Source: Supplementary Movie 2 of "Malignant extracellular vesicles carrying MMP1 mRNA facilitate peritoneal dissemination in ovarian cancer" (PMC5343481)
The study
The authors collect EVs, small membrane vesicles released by cells, from human ovarian cancer lines and from control cells, and test what they do to mesothelial cells, which line the peritoneal cavity, in mice and in culture.

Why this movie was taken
Primary human peritoneal mesothelial cells (HPMCs), isolated from surgical omentum, were grown to confluence as a culture model of the peritoneum, then given EVs. Left panel: EVs from HOSE1, an immortalised human ovarian surface epithelium line (control). Right panel: EVs from ES-2, a human ovarian cancer line (clear cell type). The grey images are transmitted light (they look like phase contrast; the mode is not stated), with no fluorescent marker described; the coloured surround is slide decoration. Recording began immediately after EVs were added, in 24-well plates on a Keyence BZ-X700, and covers 0 to 48 h. The frame interval is not stated and no clock is visible. Scale bar 100 µm.

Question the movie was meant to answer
Do the shape and arrangement of the mesothelial cells change over 48 h after EVs are added, and does this differ between the two EV sources?

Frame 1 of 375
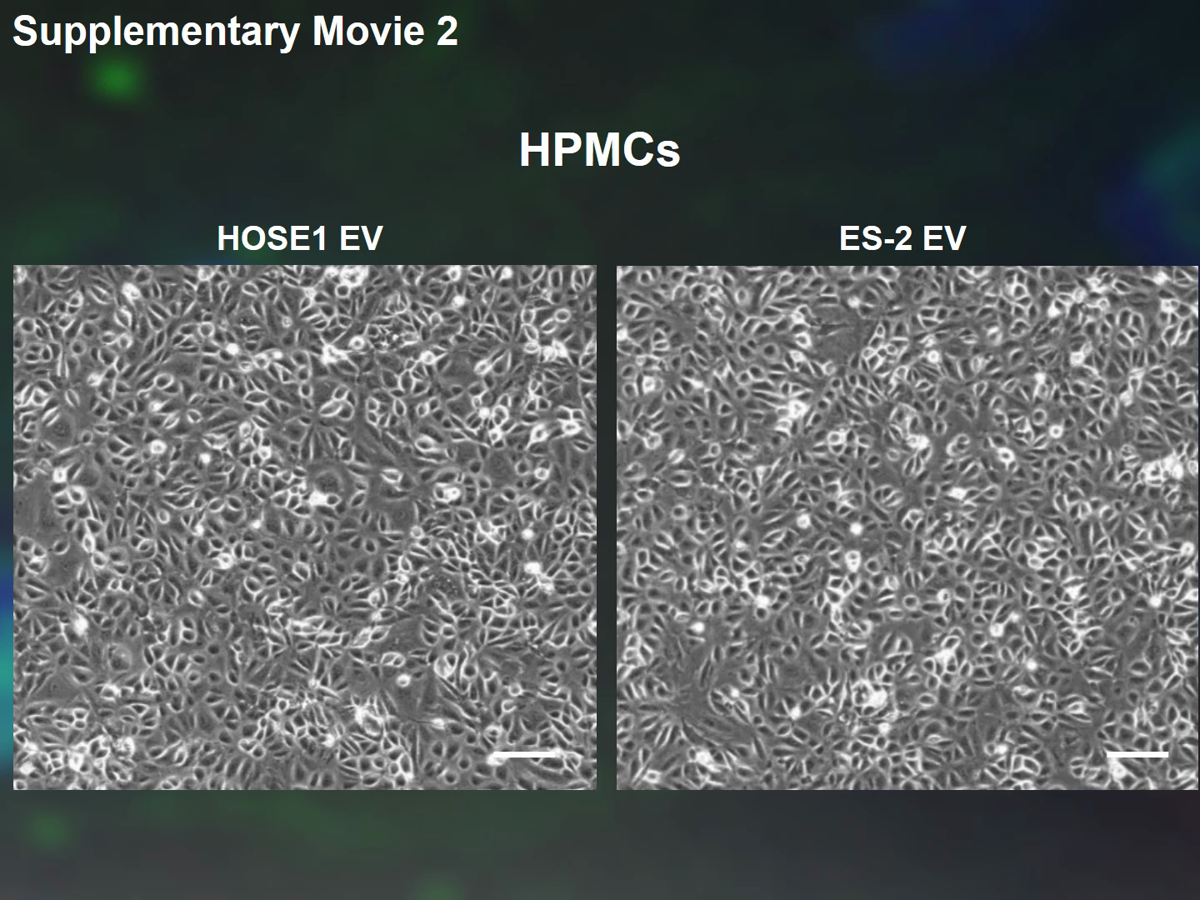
Mesothelial cells line the peritoneal cavity as a single sheet; in the body, cell-cell junctions and attachment to the underlying matrix make that sheet a barrier that tumour cells must cross to reach the tissue below. Here primary human cells rebuild the sheet on plastic, without the deeper stroma, and the experiment asks whether vesicles from a cancer line disturb it more than vesicles from ovarian surface epithelium. EVs can dock on cells or be taken up and deliver proteins, lipids and RNA; those that change signalling or gene expression would probably need hours to alter cell shape. The vesicles themselves are too small to see here, so cell shape and packing are the readout.

At the start, both cultures form crowded, essentially continuous monolayers. Most cells are compact, polygonal to short-spindle, and pressed against neighbours, with bright phase-like halos where their thicker bodies meet thin margins. Broader, flatter cells spread between the clusters, so the smooth grey patches are probably thin cytoplasm rather than bare plastic. Scattered round, bright cells in both wells could be dividing, loosely attached or dying; one frame cannot tell. Neither sheet has an obvious wound or shared long-range alignment, so the two wells begin broadly alike, as expected before EVs have had time to act.

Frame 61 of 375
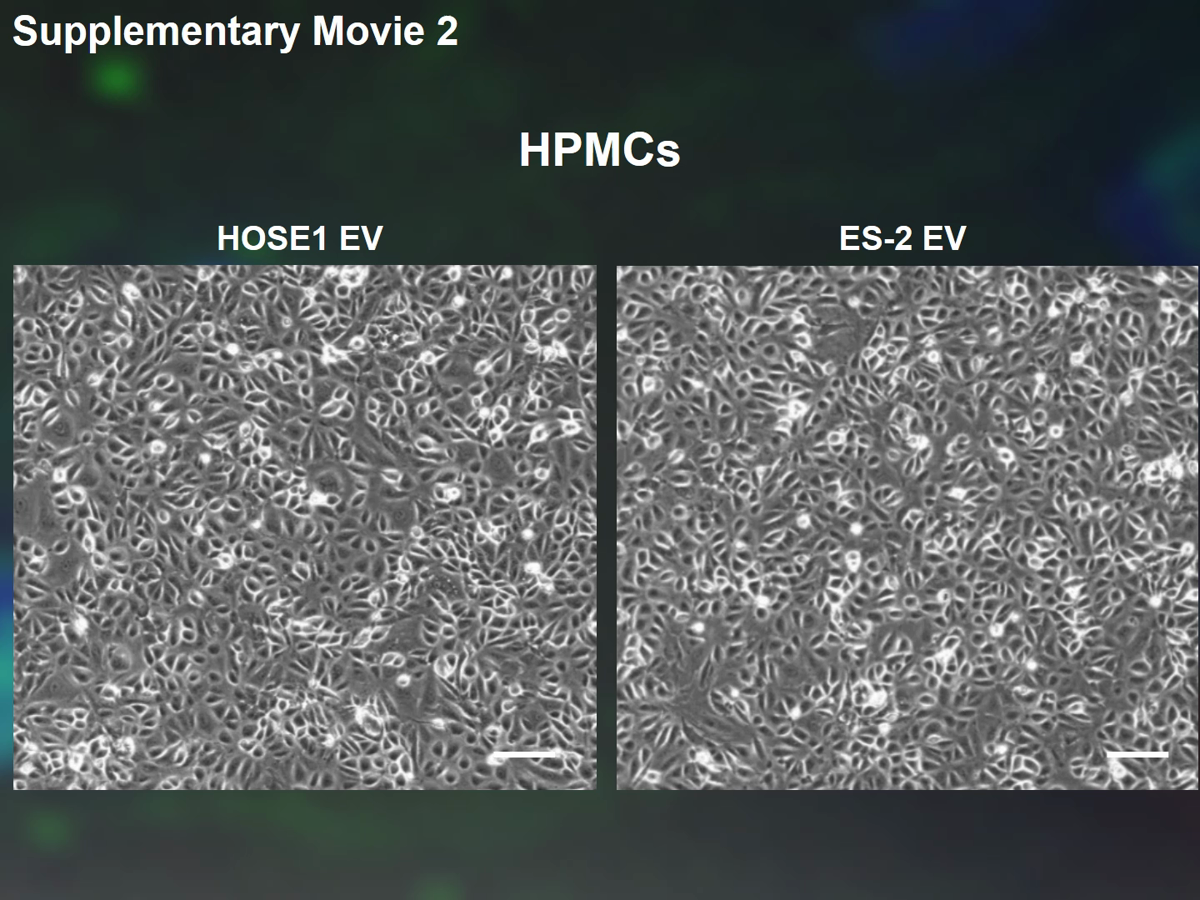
Neither mesothelial sheet changes over this interval: the same compact cells, broad flat cells and round bright cells keep their shapes, positions and neighbours in both wells. This is not biological stability. Even a confluent, junction-bound monolayer normally shows margins shifting, organelles moving and an occasional cell rounding up to divide within hours, and here no outline moves in either of two separate wells. The opening image is simply being held, so no culture time has elapsed.

The interval therefore cannot show that the cells resist either EV source, or that the response has a lag. It also leaves open whether the round cells are dividing, loosely attached or dying, since none flattens, splits or detaches. The two sheets still serve only as the starting point for comparison.

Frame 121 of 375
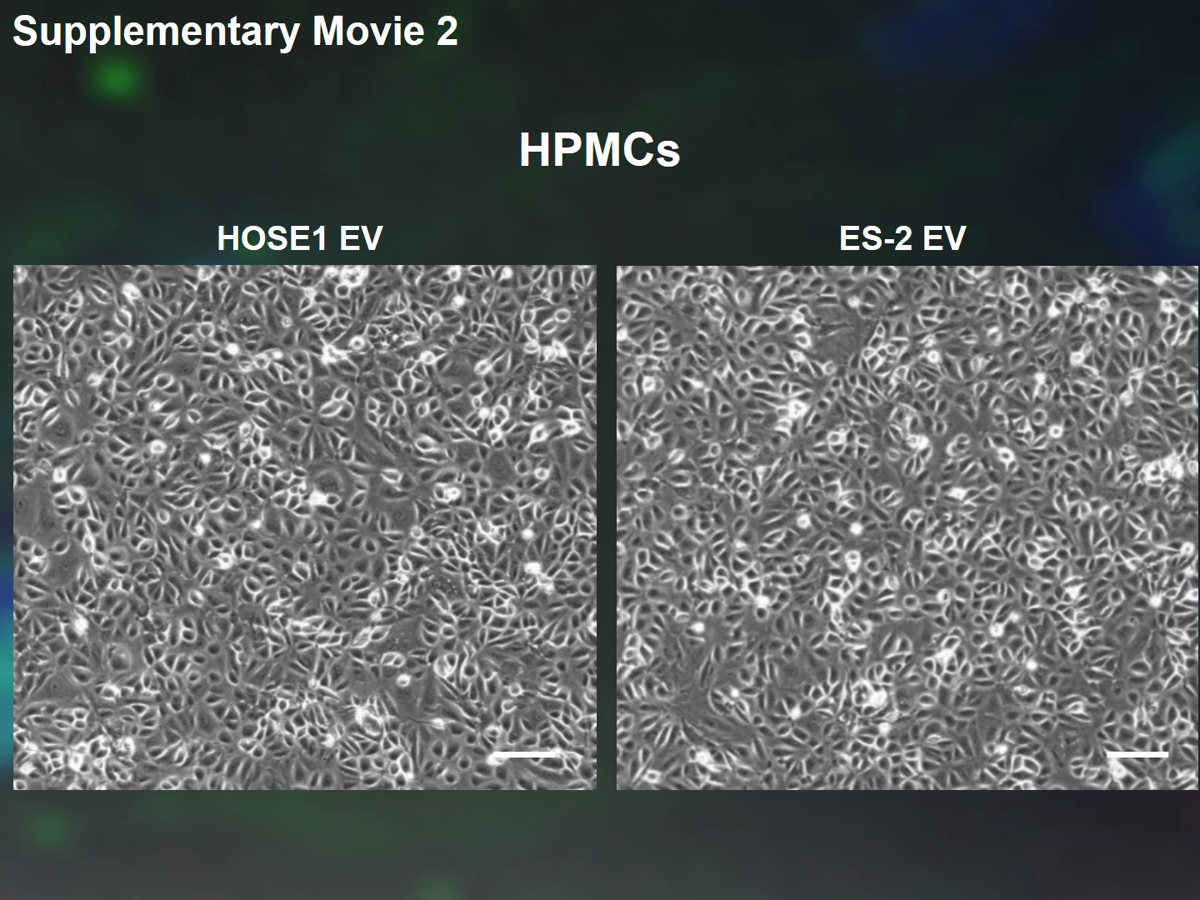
The mesothelial cells still show no change in either well: the compact cells, the broad flat cells and even the round bright cells keep the same outlines and neighbours, because the opening image is still being held. Rounded cells are the most telling. A dividing cell usually completes mitosis and flattens again within an hour or two, and a dying or loosely attached cell tends to bleb, shift or float away; none does so in either well, which living monolayers could not manage over many hours.

The frame number is therefore no guide to culture time so far, and this is still the moment just after EVs were added. Whether EVs have been taken up, and whether ES-2 EVs act differently from HOSE1 EVs, remains untested by what has been shown so far.

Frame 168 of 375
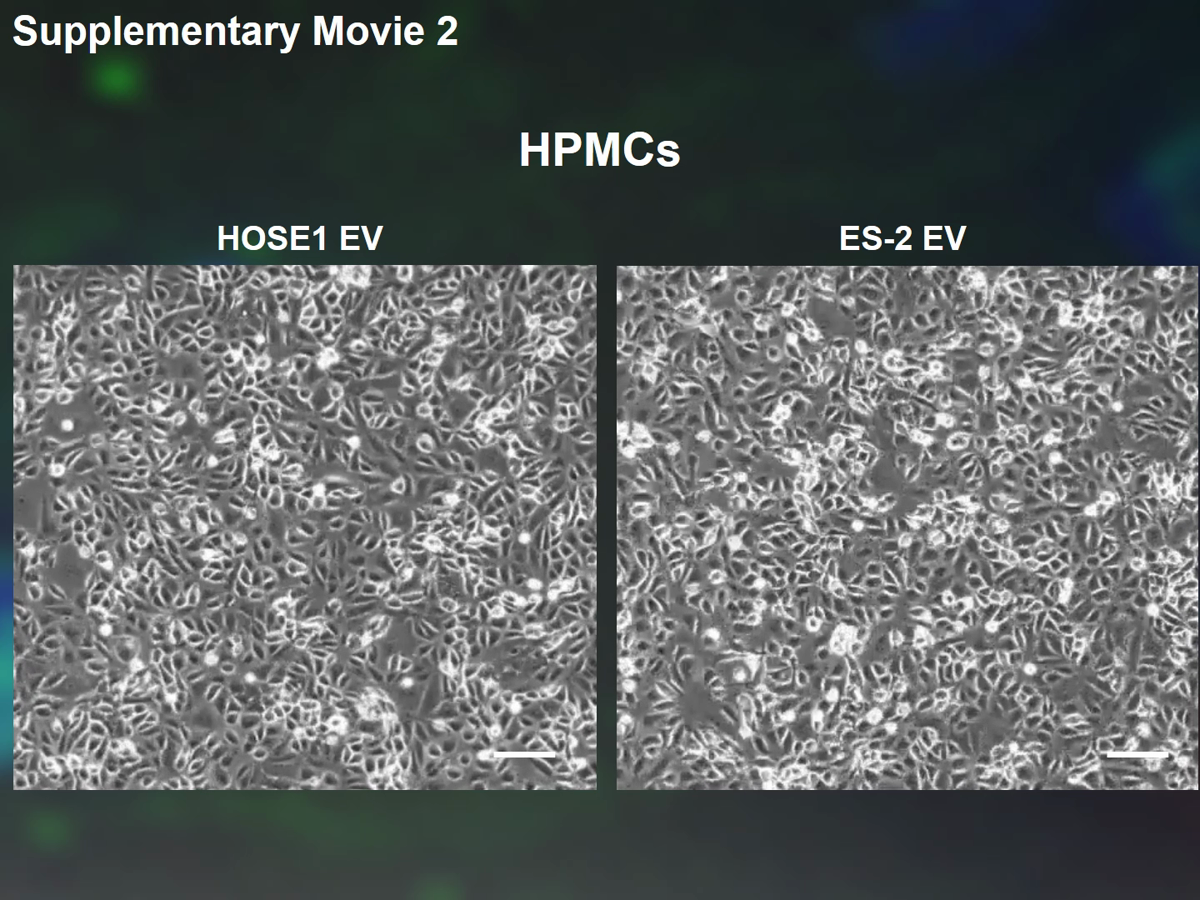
Mesothelial cells in both wells are now moving and changing neighbours, so the living sequence has begun. If the movie's 73 different images span the 48 h evenly, each step is 40 min and about 3 h of culture are now shown. Such motion within the first hour is too early to need new gene expression in response to EVs, and fresh medium, handling or ordinary turnover could all contribute. In both wells compact cells shift, regroup and brighten as they thicken, while the sheet stays continuous.

The ES-2-EV well changes slightly more: thick, bright cell bodies rise from about 6% to 11% of the field, against about 6% to 8% with HOSE1 EVs, and neighbours rearrange more between images. Most of these cells remain polygonal and only a few are round, so this looks like local bunching, through contraction, crawling over one another or both, rather than general retraction. Smooth patches enlarge only a little, to about 3% of the field in both wells, and may be thinly spread cytoplasm. A small early difference in one field per well could be chance, and barrier loss is not shown.

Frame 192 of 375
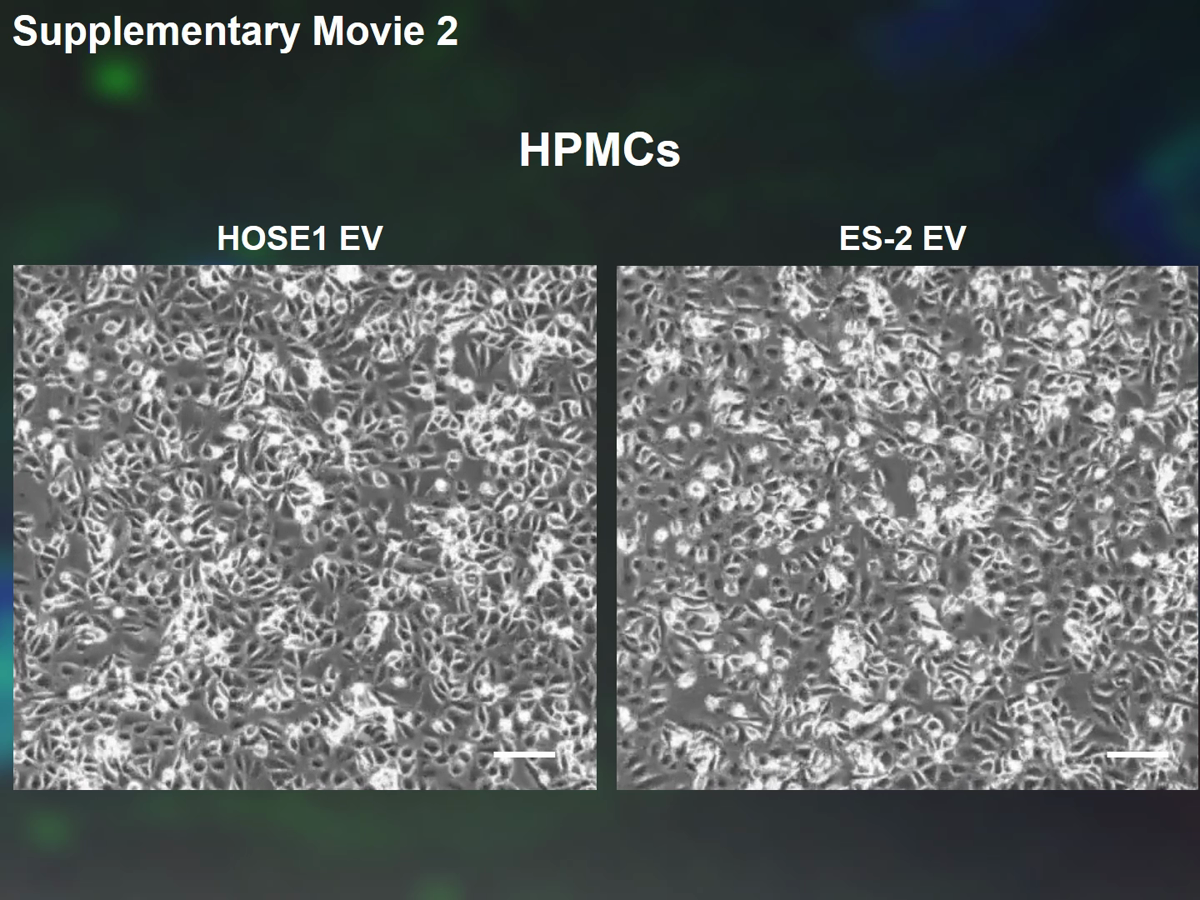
Mesothelial cells in both wells keep gathering into thick, bright clusters, so the sheets are becoming uneven as cells pull together and others stay thinly spread. In the ES-2-EV well, early small clumps partly disperse and re-form elsewhere; later ones grow larger and last longer, including a band of cells piling up along one edge of a persistent smooth patch. This suggests that cell-cell attachment and contractile pull are starting to outcompete attachment to the plastic, though cells crawling over one another or dying within the clumps could look similar. Some cells between clumps look slimmer, which may reflect tension or migration; a mesenchymal shift would need markers.

The HOSE1-EV sheet now clusters just as much: near 9 h, thick bright cells cover about 13% of the field and smooth patches about 4% in both wells. The slight early lead of the ES-2-EV well has closed, apart from somewhat more isolated round bodies there. Most of the response so far is therefore shared and could come from crowding, culture conditions or a general EV effect. Neither sheet has clearly detached.

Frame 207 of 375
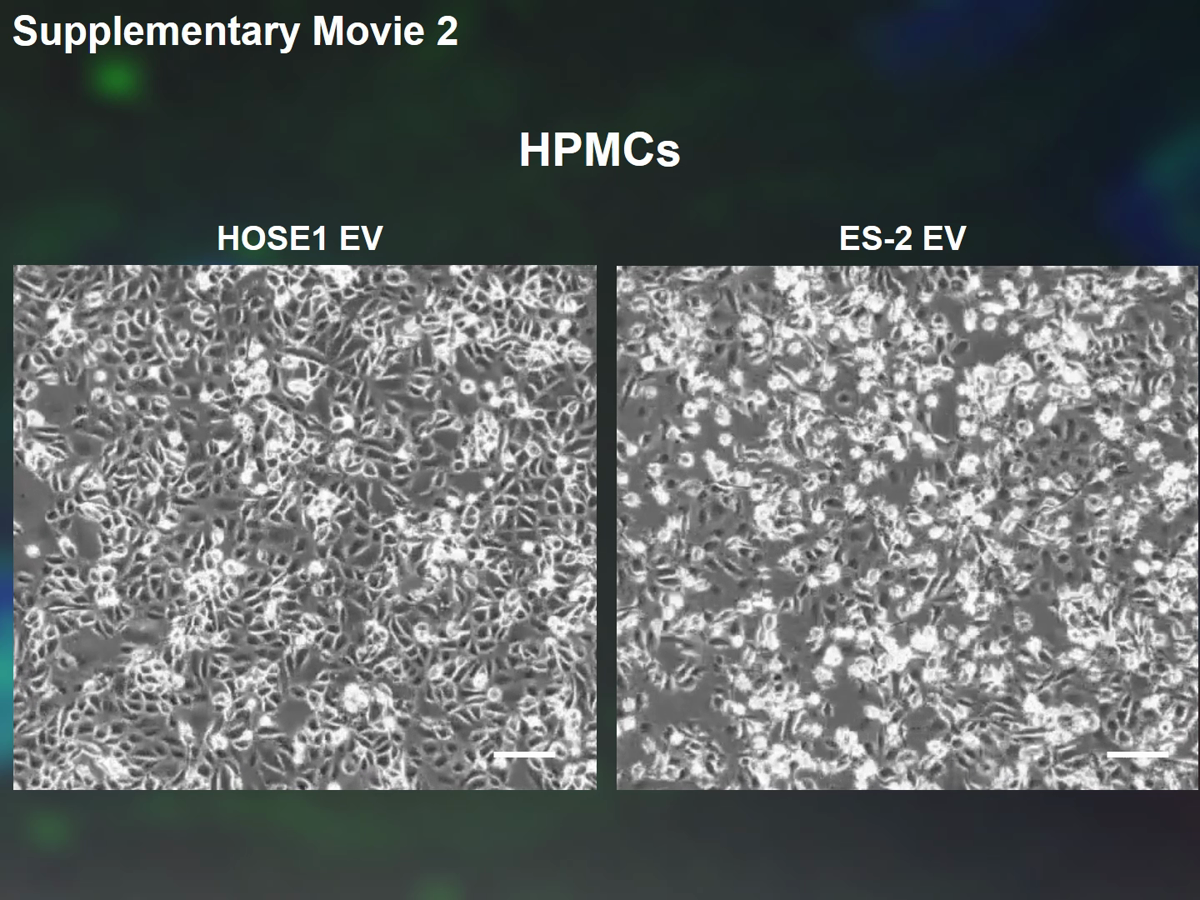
Mesothelial cells in the ES-2-EV well are now losing their spread shape across the whole field. From about 9 to 10 h onward many retract into bright, rounded bodies, both singly and in shifting clumps, while smooth patches widen and multiply between them, from about 4% of the field to 10% by 12 h. Because so many round up alone, clumping by cell-cell pull cannot be the whole explanation; loss of grip on both neighbours and plastic is probably involved. The rounding is too widespread for mitosis to be the main cause, and early death becomes a stronger candidate, though only a death marker could separate it from contraction or detachment. Flat cells with visible nuclei persist in some patches, so these are not all bare plastic.

The HOSE1-EV sheet holds its state rather than following: some clusters loosen as others tighten, their total extent hardly changes, and most cells stay spread, polygonal or spindle-shaped, with smooth patches still near 4%. The two wells thus stop behaving alike here, after hours of similar clustering. A delay of this length leaves time for signalling and protein synthesis, but replicates are needed to attribute the split to EV source.

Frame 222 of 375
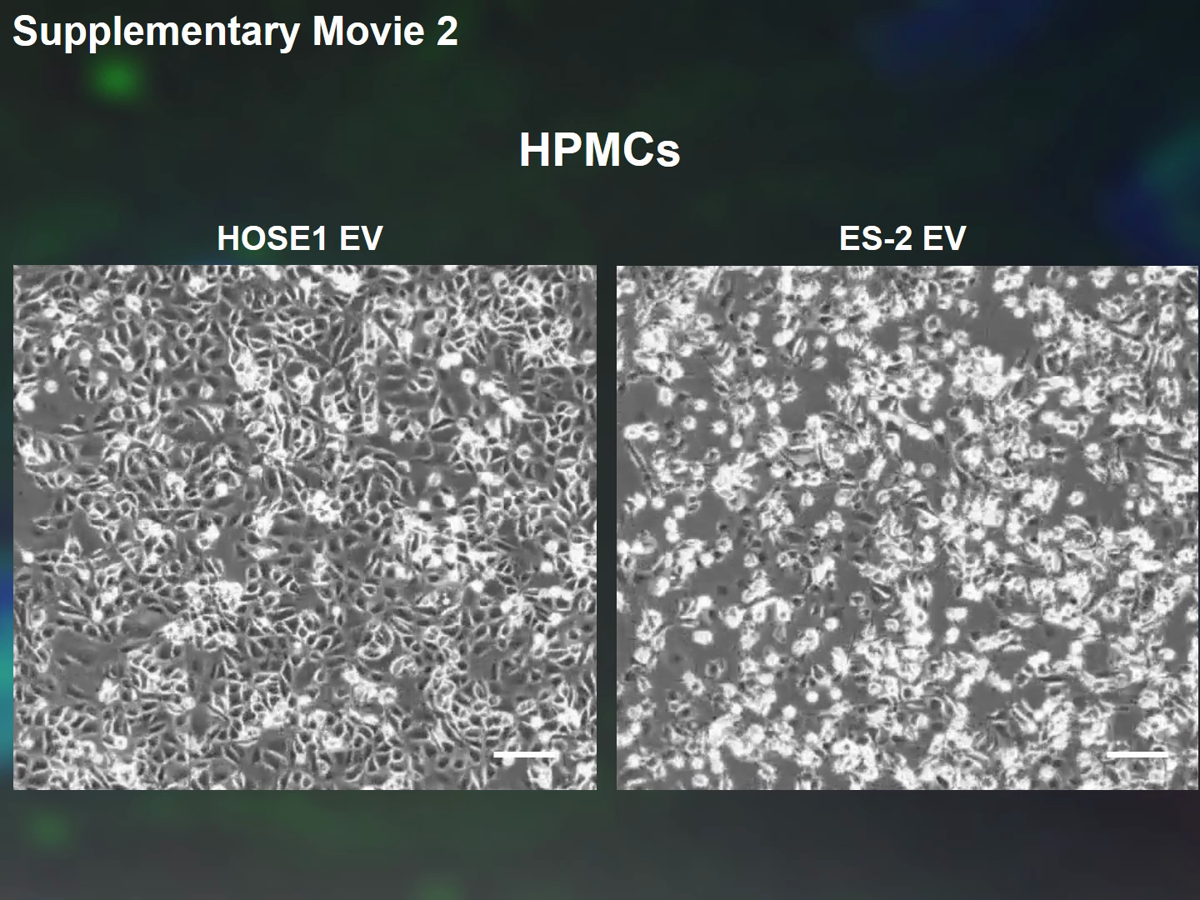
The ES-2-EV sheet is breaking up further, because mesothelial cells keep retracting faster than their neighbours spread to replace them. Smooth patches widen gradually and begin to join, leaving rounded cells, short spindles and irregular clumps between them. Several patches that held flat cells with visible nuclei now show far fewer, so the earlier caution that they were thin cytoplasm has weakened: some are probably exposed plastic, though very thin cell margins could still escape detection.

Clumps shift and re-form, but overall the sheet does not recover its spread shape, which argues against a wave of mitosis. Sustained contraction with loss of adhesion, or cell death, fits better. In other epithelia, losing anchorage can itself trigger apoptosis, so the two may be linked, but this contrast cannot show which comes first.

The HOSE1-EV cells shift locally and form small bright clusters, yet most remain spread and in contact. The wells have therefore diverged further, which makes culture conditions shared by both less likely as the whole explanation.

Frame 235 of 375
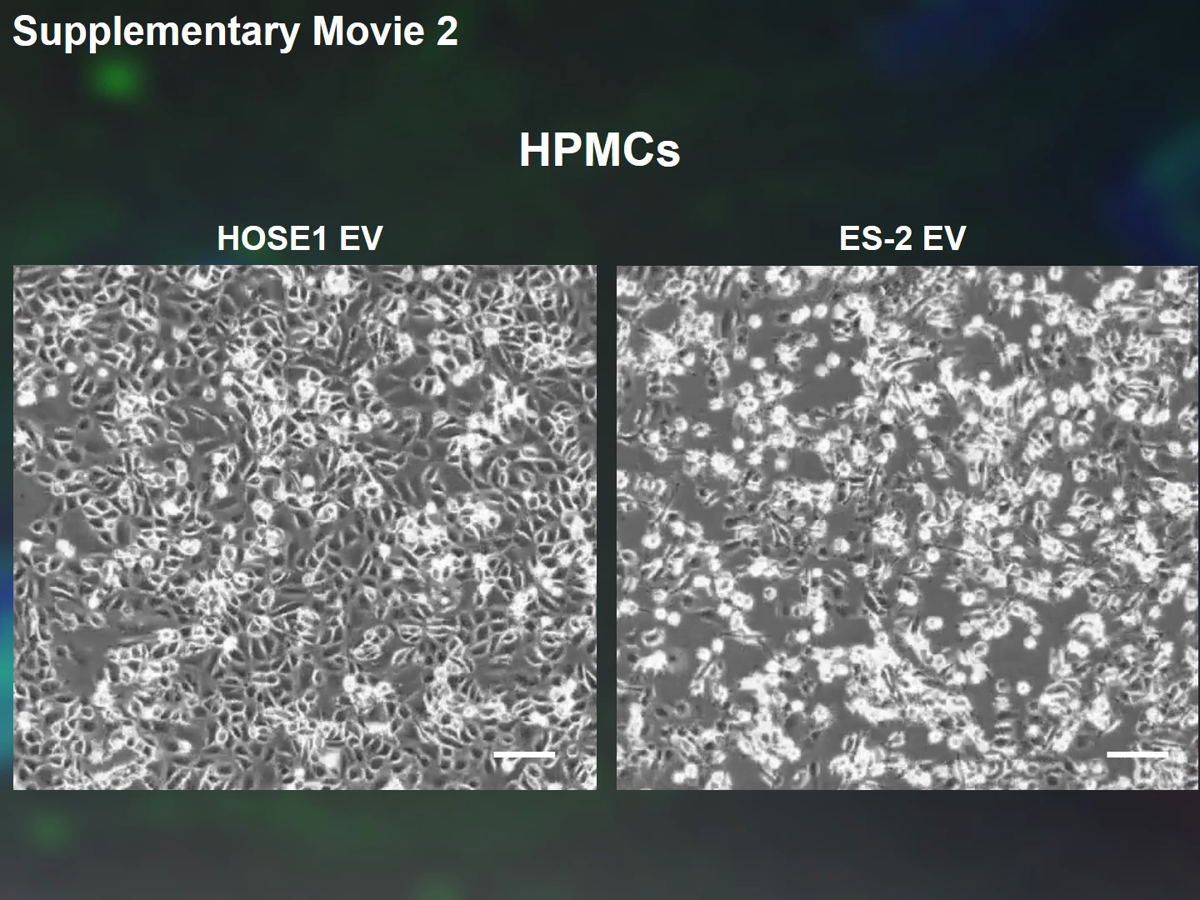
The ES-2-EV mesothelial cells are now reorganising more than simply retracting: scattered cells collect into thick clumps and branching strands, including a large mass that assembles in the lower part of the field, while clear spaces open around them. The gaps are not fixed. One opens near the centre-right and is then largely occupied again, as others widen elsewhere, so the last note's picture of patches steadily enlarging was too simple. Slim spindles and thin processes between clumps suggest that many cells still pull and crawl, which weakens mass death as the main explanation. Weak grip on the plastic with persisting cell-cell attachment and contractility fits better, although loosely held round cells could also drift together passively, and some may be dying.

In the HOSE1-EV well, cells shift and small bright clusters loosen or form elsewhere, but most stay spread against their neighbours. Continued movement there shows that motility alone does not break a sheet; the ES-2-EV cells differ in failing to restore a spread, continuous layer.

